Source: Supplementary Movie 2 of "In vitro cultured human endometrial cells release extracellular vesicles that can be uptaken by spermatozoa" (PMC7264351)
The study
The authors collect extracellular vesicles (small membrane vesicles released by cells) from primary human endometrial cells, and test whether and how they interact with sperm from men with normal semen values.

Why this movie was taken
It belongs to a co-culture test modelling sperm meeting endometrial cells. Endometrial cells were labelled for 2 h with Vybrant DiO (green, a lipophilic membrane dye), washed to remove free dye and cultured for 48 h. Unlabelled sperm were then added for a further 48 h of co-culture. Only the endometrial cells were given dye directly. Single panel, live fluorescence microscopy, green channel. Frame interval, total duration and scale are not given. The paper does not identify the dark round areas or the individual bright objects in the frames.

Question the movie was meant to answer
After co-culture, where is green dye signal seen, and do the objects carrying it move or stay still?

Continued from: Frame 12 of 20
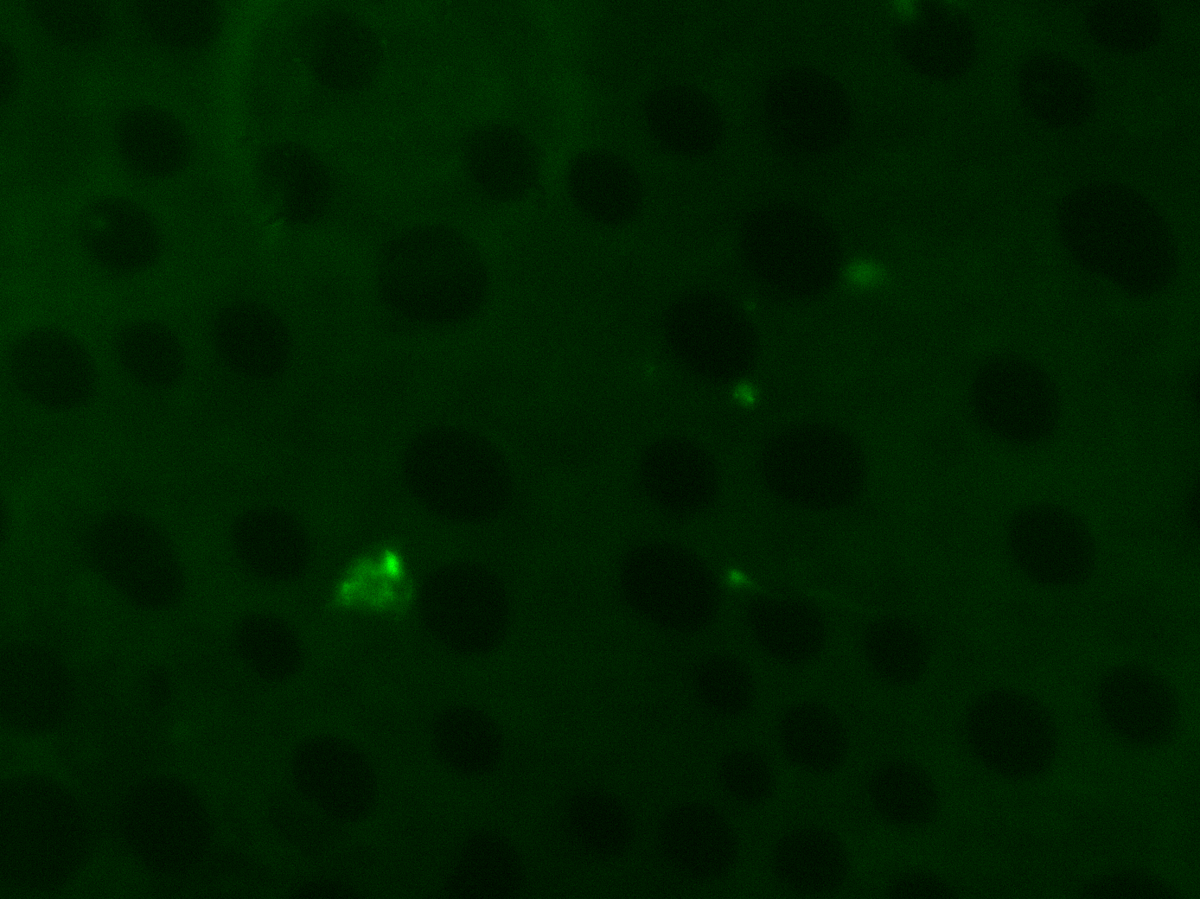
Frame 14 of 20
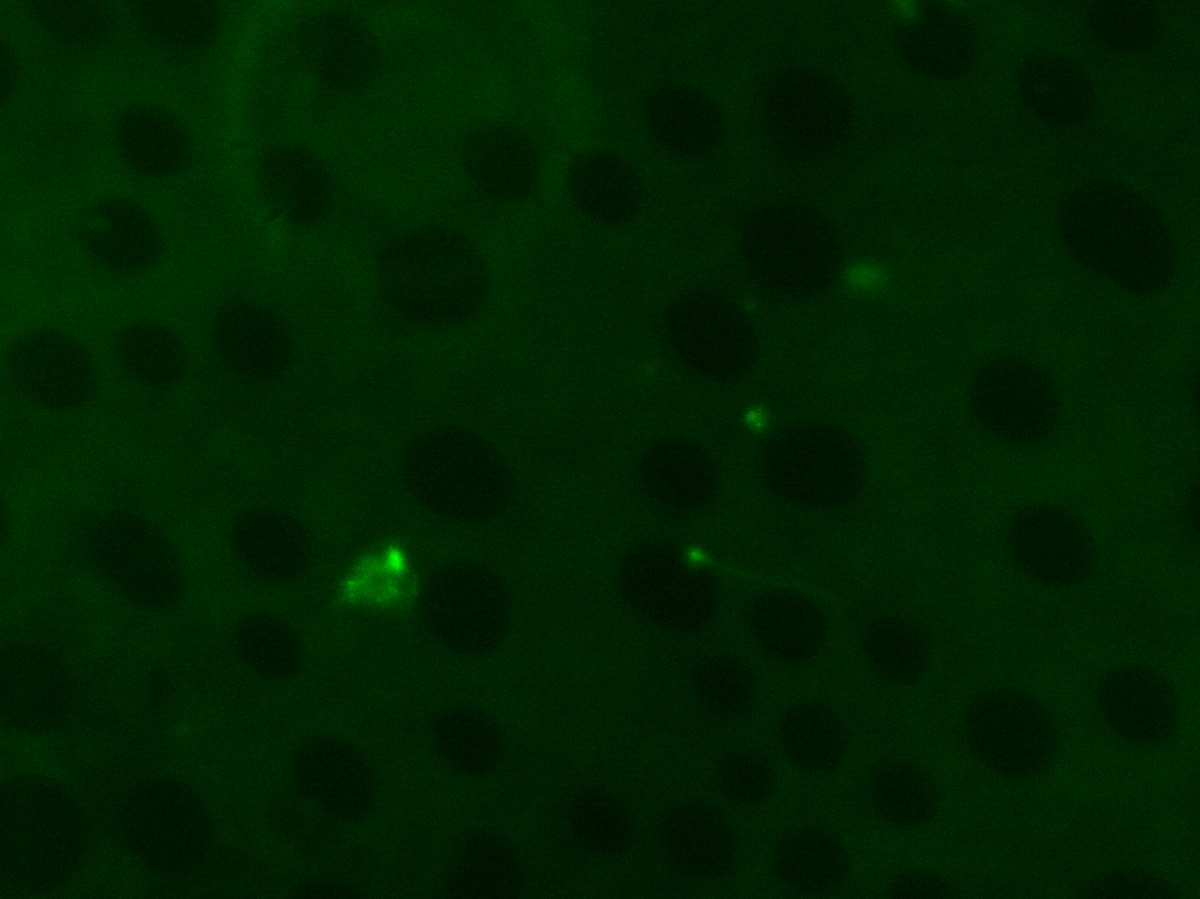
The sperm keeps swimming, its head advancing about a third of the visible tail length in two near-equal steps and passing over the edge of the next oval. It neither slows nor turns sharply there, which again suggests that it swims at a different depth from the oval. The flagellum now follows in a gentle curve, consistent with continued beating. The head brightens again by about 30% while the large mass does not, so its earlier dimming was reversible, which supports rolling or focus rather than dye loss.

The granular cluster continues away from its former oval into the open gap, covering a little over half the sperm's distance at a wide angle to its path. Its second step is shorter than its first and its lobes rearrange. The out-of-focus arcs again slide in nearly the cluster's direction, though less far, so drift in a local flow is the simplest account, while the sperm crosses that flow under its own power. An unseen, unlabelled sperm pushing the clump remains possible, but no tail appears.

The large mass shifts only slightly, and the dimmer spot stays put.

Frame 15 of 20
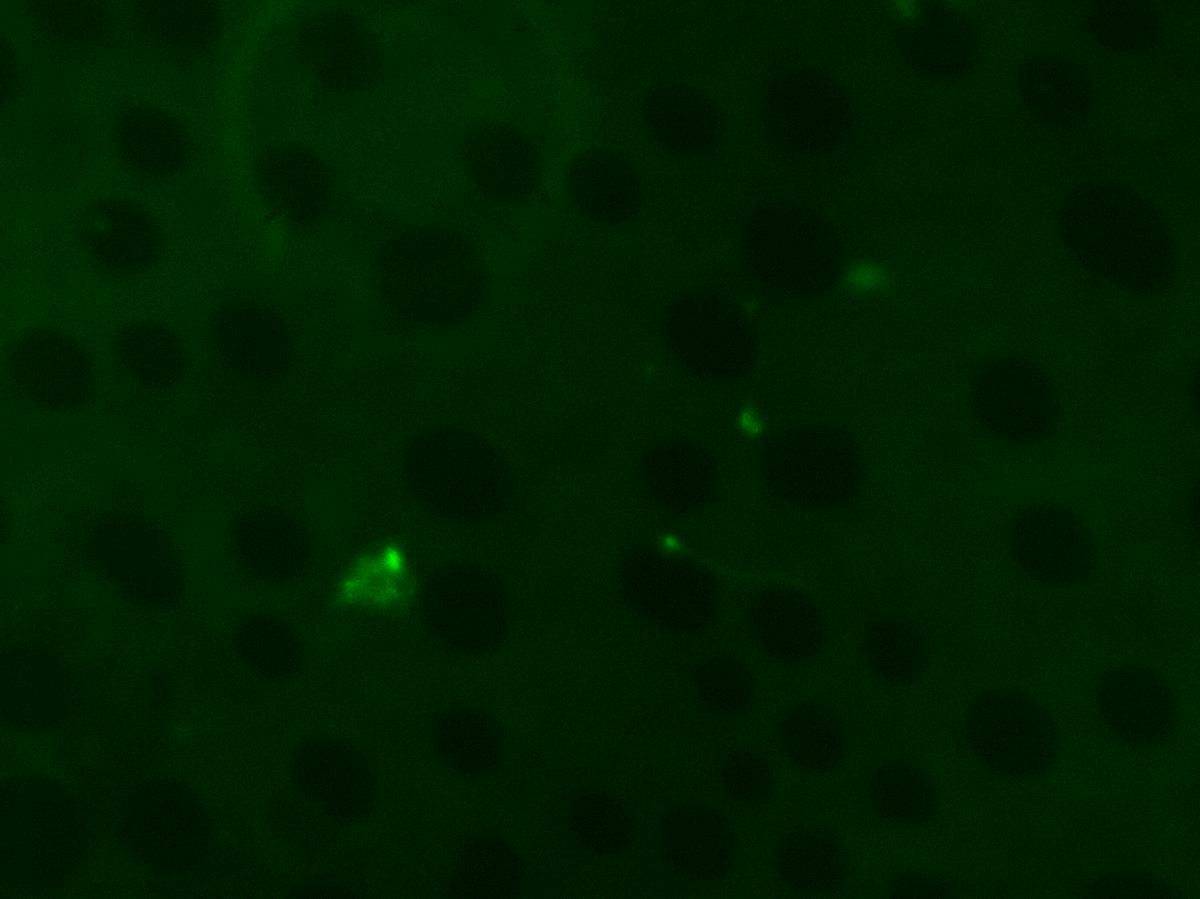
The sperm continues to propel itself, its head advancing about a fifth of the visible tail length, slightly more than in the last two steps, to the rim of the oval it was crossing. The step keeps almost the previous heading and lies close to the line of the near tail, so the head's side-to-side swing is small here. The flagellum has changed from a gentle curve to a sharper bend behind the head with a flatter far part; the tail is still beating, although the beats themselves are not resolved. Its head remains the brightest part, so dye and motility still coexist.

The granular cluster slows to about a quarter of the sperm's distance and turns from its earlier path, while changing from roundish to elongated and lobed. Part of this small shift may be rotation. The out-of-focus arcs also advance less in this interval. Slowing while tumbling suits a loose membrane aggregate in uneven local flow better than self-propulsion, but intermittent pushing by an unseen sperm remains possible. The dimmer spot and large mass stay essentially in place.

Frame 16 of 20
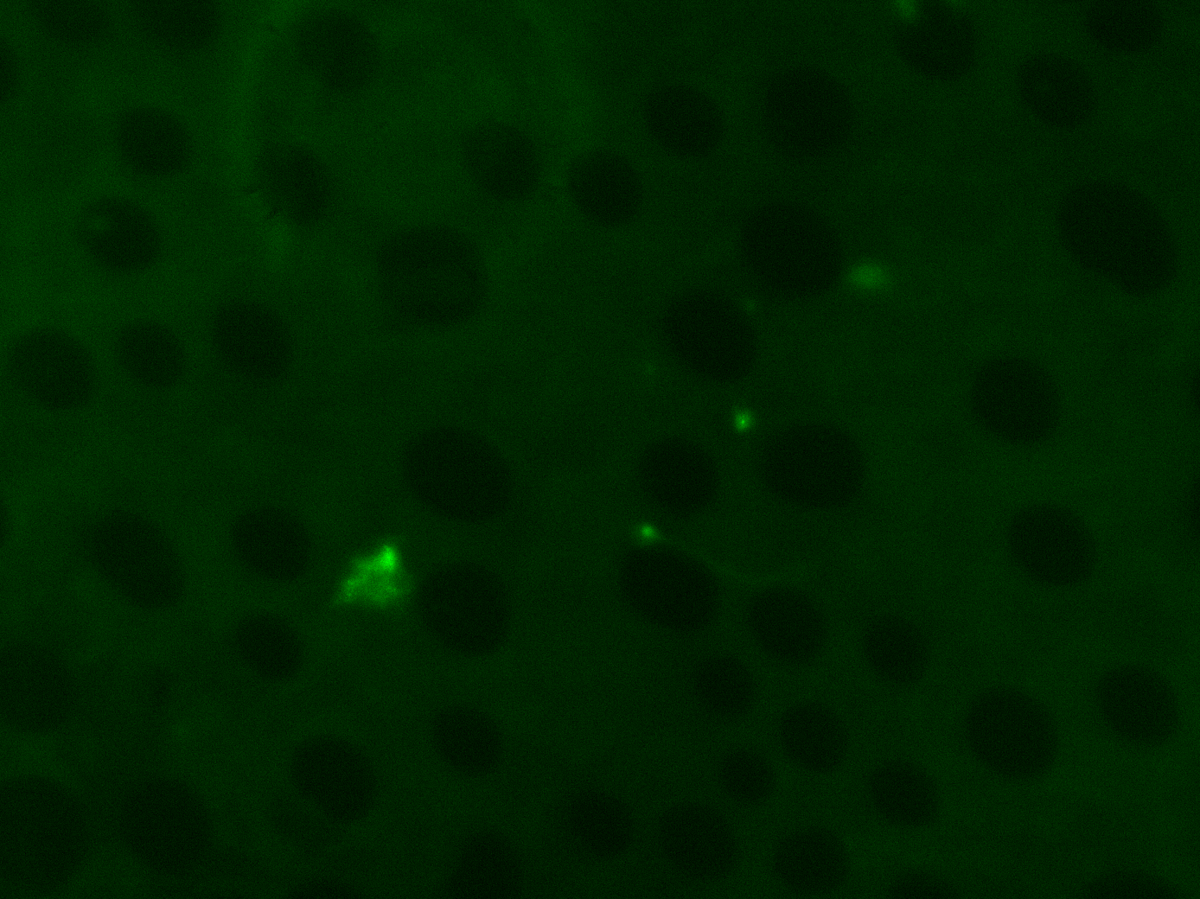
The sperm keeps propelling itself, its head moving off the oval's rim into the gap beside the next oval. It advances about one-sixth of the visible tail length, close to the previous step. This step runs in line with the near half of the flagellum. The bend that sat close behind the head now lies farther back, with the far tail curving the other way. A bend travelling toward the tip would produce this, but so would successive unseen beats.

The granular cluster shifts only about a quarter as far and condenses from an elongated, lobed shape into a compact spot. Its small shift is toward the same side as the sperm's travel, continuing the turn begun in the previous step, while the out-of-focus arcs keep sliding the way the cluster used to go. The two no longer share a direction, so either the flow differs between depths or something unseen is nudging the clump; steady propulsion looks unlikely. The dimmer spot remains essentially stationary. The large mass stays where it is, but its compact bright knob spreads into a broader patch, so this body is still turning or changing shape.

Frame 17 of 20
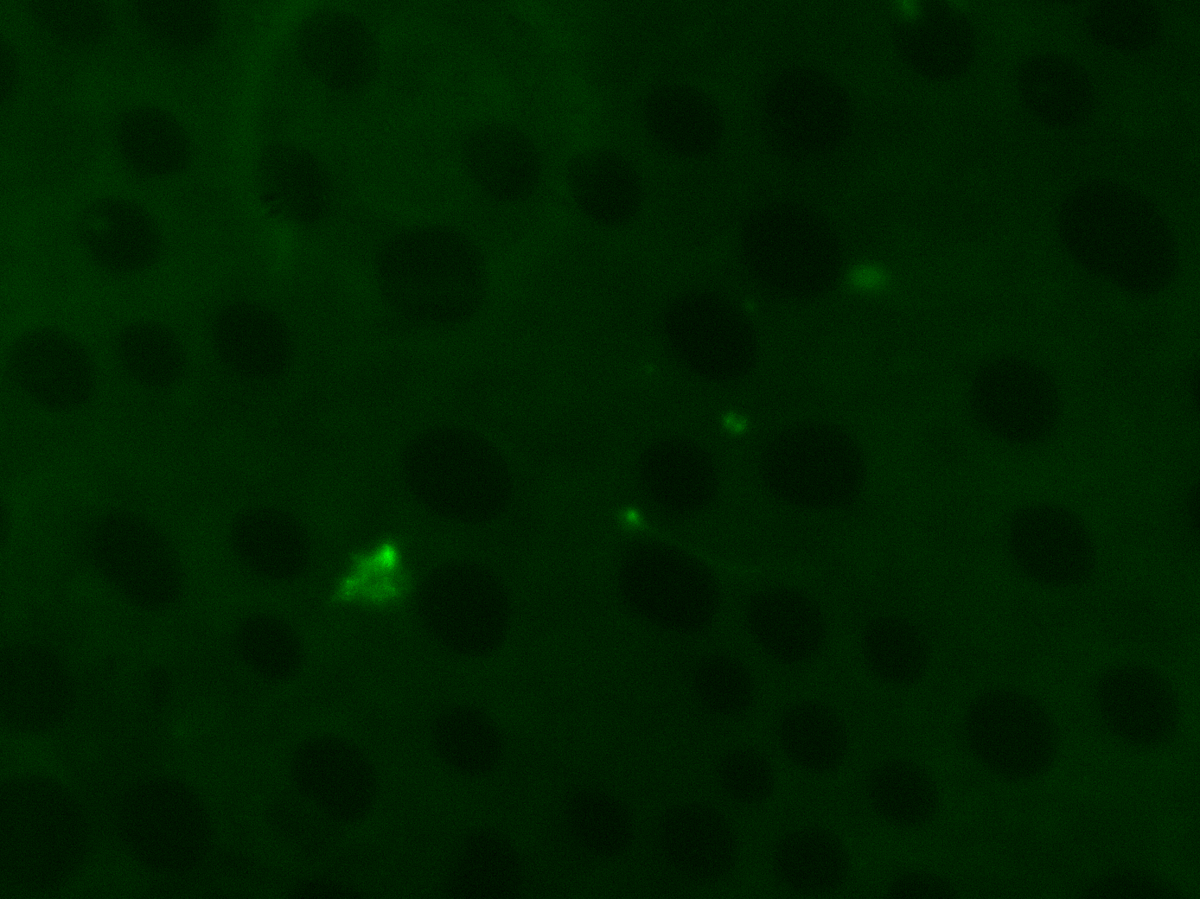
The sperm is still driving itself forward through the gap between the two nearest ovals, although this step is a little shorter, roughly one-seventh of the tail length visible before. The cell may have slowed slightly, or it may be tilting out of the focal plane, which would shorten its apparent travel and fit the fainter tail tip. The step again swings a little to one side of the tail's line, as expected from yaw. The flagellum keeps almost the same gentle curve, but this need not mean the beating has stopped: the cell still advances, and successive frames may catch similar phases of unseen beats.

The granular cluster opens from a compact spot into two bright lobes and moves about two-fifths as far as the sperm. This is its third step in a row toward that side, now a little longer than the last, so it is travelling as well as turning. A tumbling aggregate drifting in changing local flow fits, though an unseen sperm could be pushing it. The dimmer spot and large mass stay in place.

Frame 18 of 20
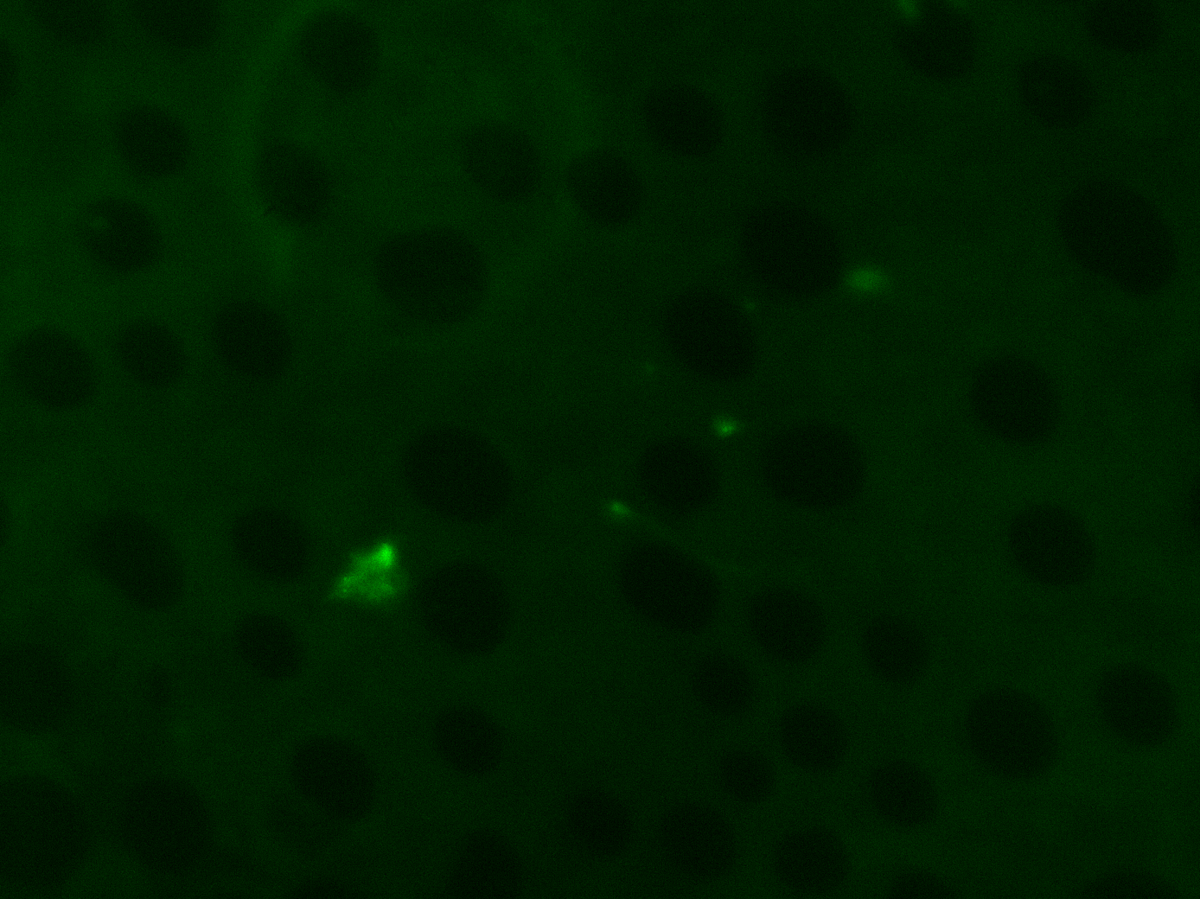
The sperm is still swimming head-first, now past the narrowest part of the gap between the two nearest ovals. Its head advances by about one-ninth of the visible tail length, about a quarter less than the last step and the shortest so far. A second shortened step makes modest slowing more plausible. The head is also about a third fainter while the large mass keeps its brightness, so the cell may instead be tilting or leaving the focal plane. This step runs nearly along the tail's line, with little yaw. The head has changed from round to elongated along the swimming axis, which fits a flattened head rolling as the flagellum beats, although focus could contribute.

The granular cluster closes from two lobes into a compact spot and travels a little over half as far as the sperm, its fourth step toward the same side. That persistence fits drift in a changed local current, with tumbling, though an unseen sperm could still be pushing it. The out-of-focus arcs, now most of a large ring, make one of their longest shifts in a different direction, so the medium is not moving as one block. The dimmer spot and large mass stay essentially in place.

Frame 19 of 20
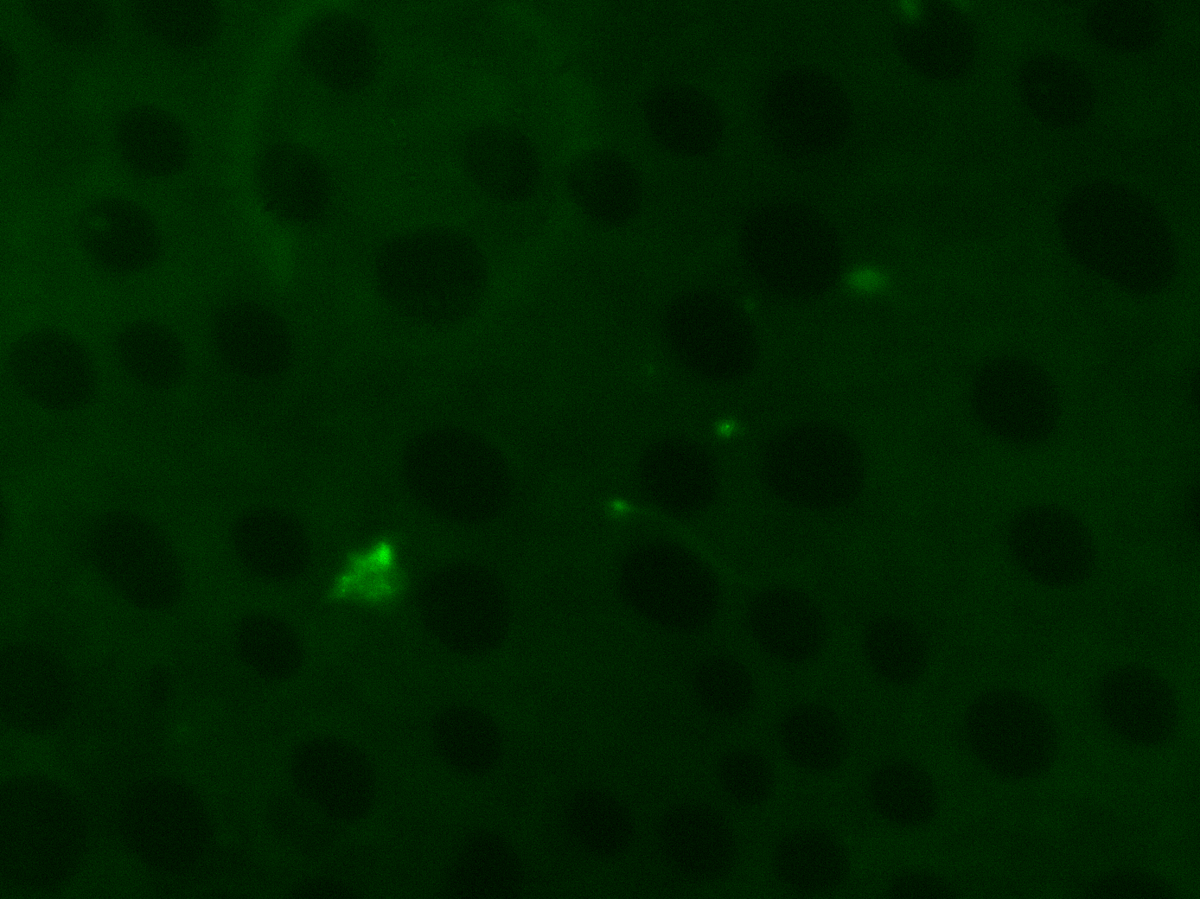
The sperm's flagellum is still bending, but this time the cell makes almost no headway. Its head stays in the gap between the ovals, shifting by only a fraction of its own length and sideways rather than forward. Meanwhile the tail changes from a shallow slope into an arch that leaves the head nearly straight and then curves down along the edge of the neighbouring oval. The axoneme therefore appears active, so the cell has not simply become immotile.

The granular cluster, which had been travelling steadily, also stops almost completely, and so does the large out-of-focus ring, which had just made a long shift. Three separate objects at different places and depths pausing together suggests a shorter real time between these frames: a fast beat could reshape the tail while net travel stays small. The interval is not given, so the sperm's head briefly sticking or stalling remains possible, with the other pauses a coincidence. The slowing I suggested earlier is therefore not confirmed by this step. The dimmer spot and large mass stay in place, and the dye remains on the sperm's head and tail.

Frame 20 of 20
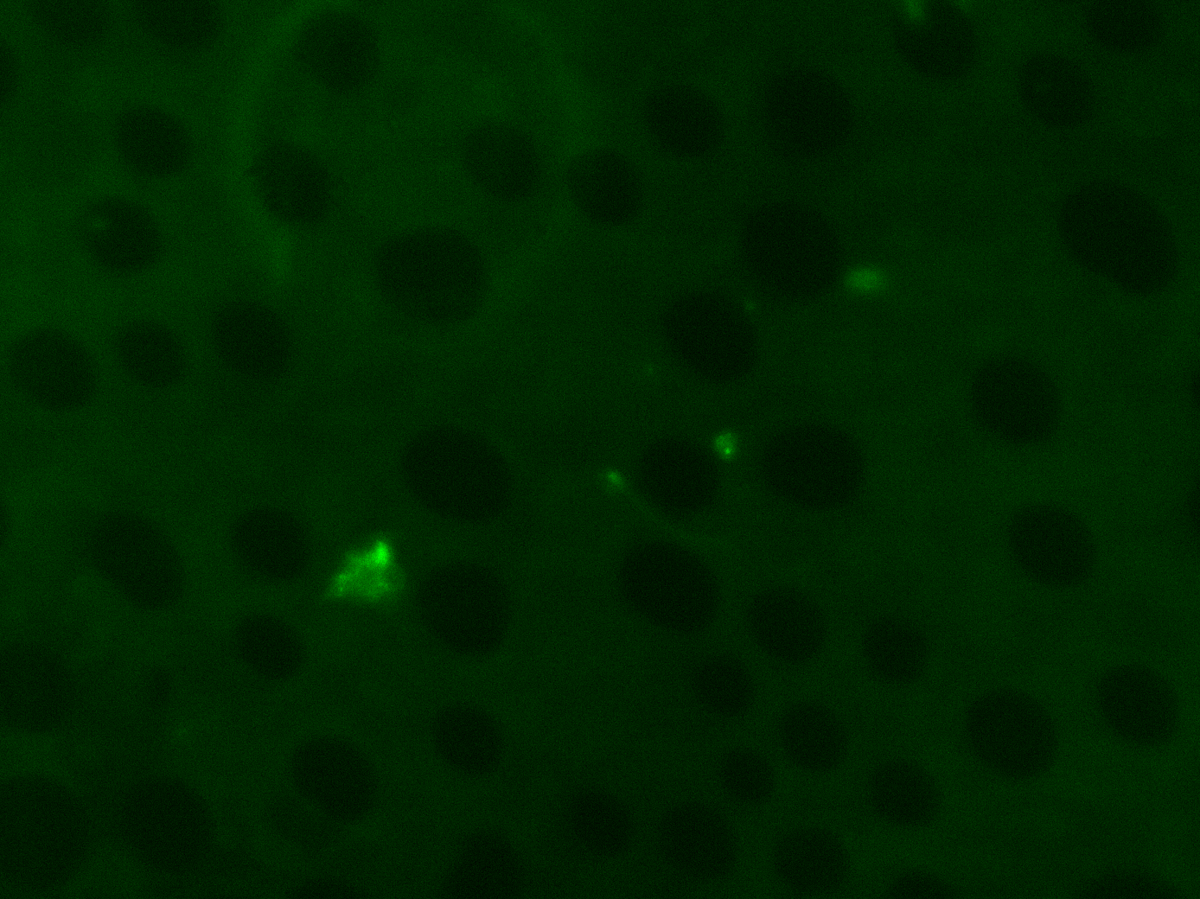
The sperm resumes travelling, so its near-stop was brief: its head moves on by about one-fifth of the visible tail length and swings well to one side of the tail's line. The flagellum reverses from an arch to the opposite bow, running straight back from the head before flattening beside the neighbouring oval. This fits alternating dynein-driven bending, with a large sideways yaw in this step.

The granular cluster also restarts, covering roughly two-thirds of the sperm's distance while lengthening from a compact spot into a dim body with one bright grain at its end. Averaged over the last two intervals, both move about as far per frame as they did just before the pause, which fits a short interval followed by a long one better than a stuck head. The out-of-focus ring does not restart, however, so this timing explanation is not secure. Sperm and cluster now move in nearly opposite directions, so one shared current cannot carry both; the cluster's repeated changes of shape fit tumbling, though an unseen sperm remains possible.

The dimmer spot and large mass stay put. The movie therefore ends with signal on a motile sperm and on nearly stationary material, but it does not show whether vesicles, contact or leaked dye delivered it.

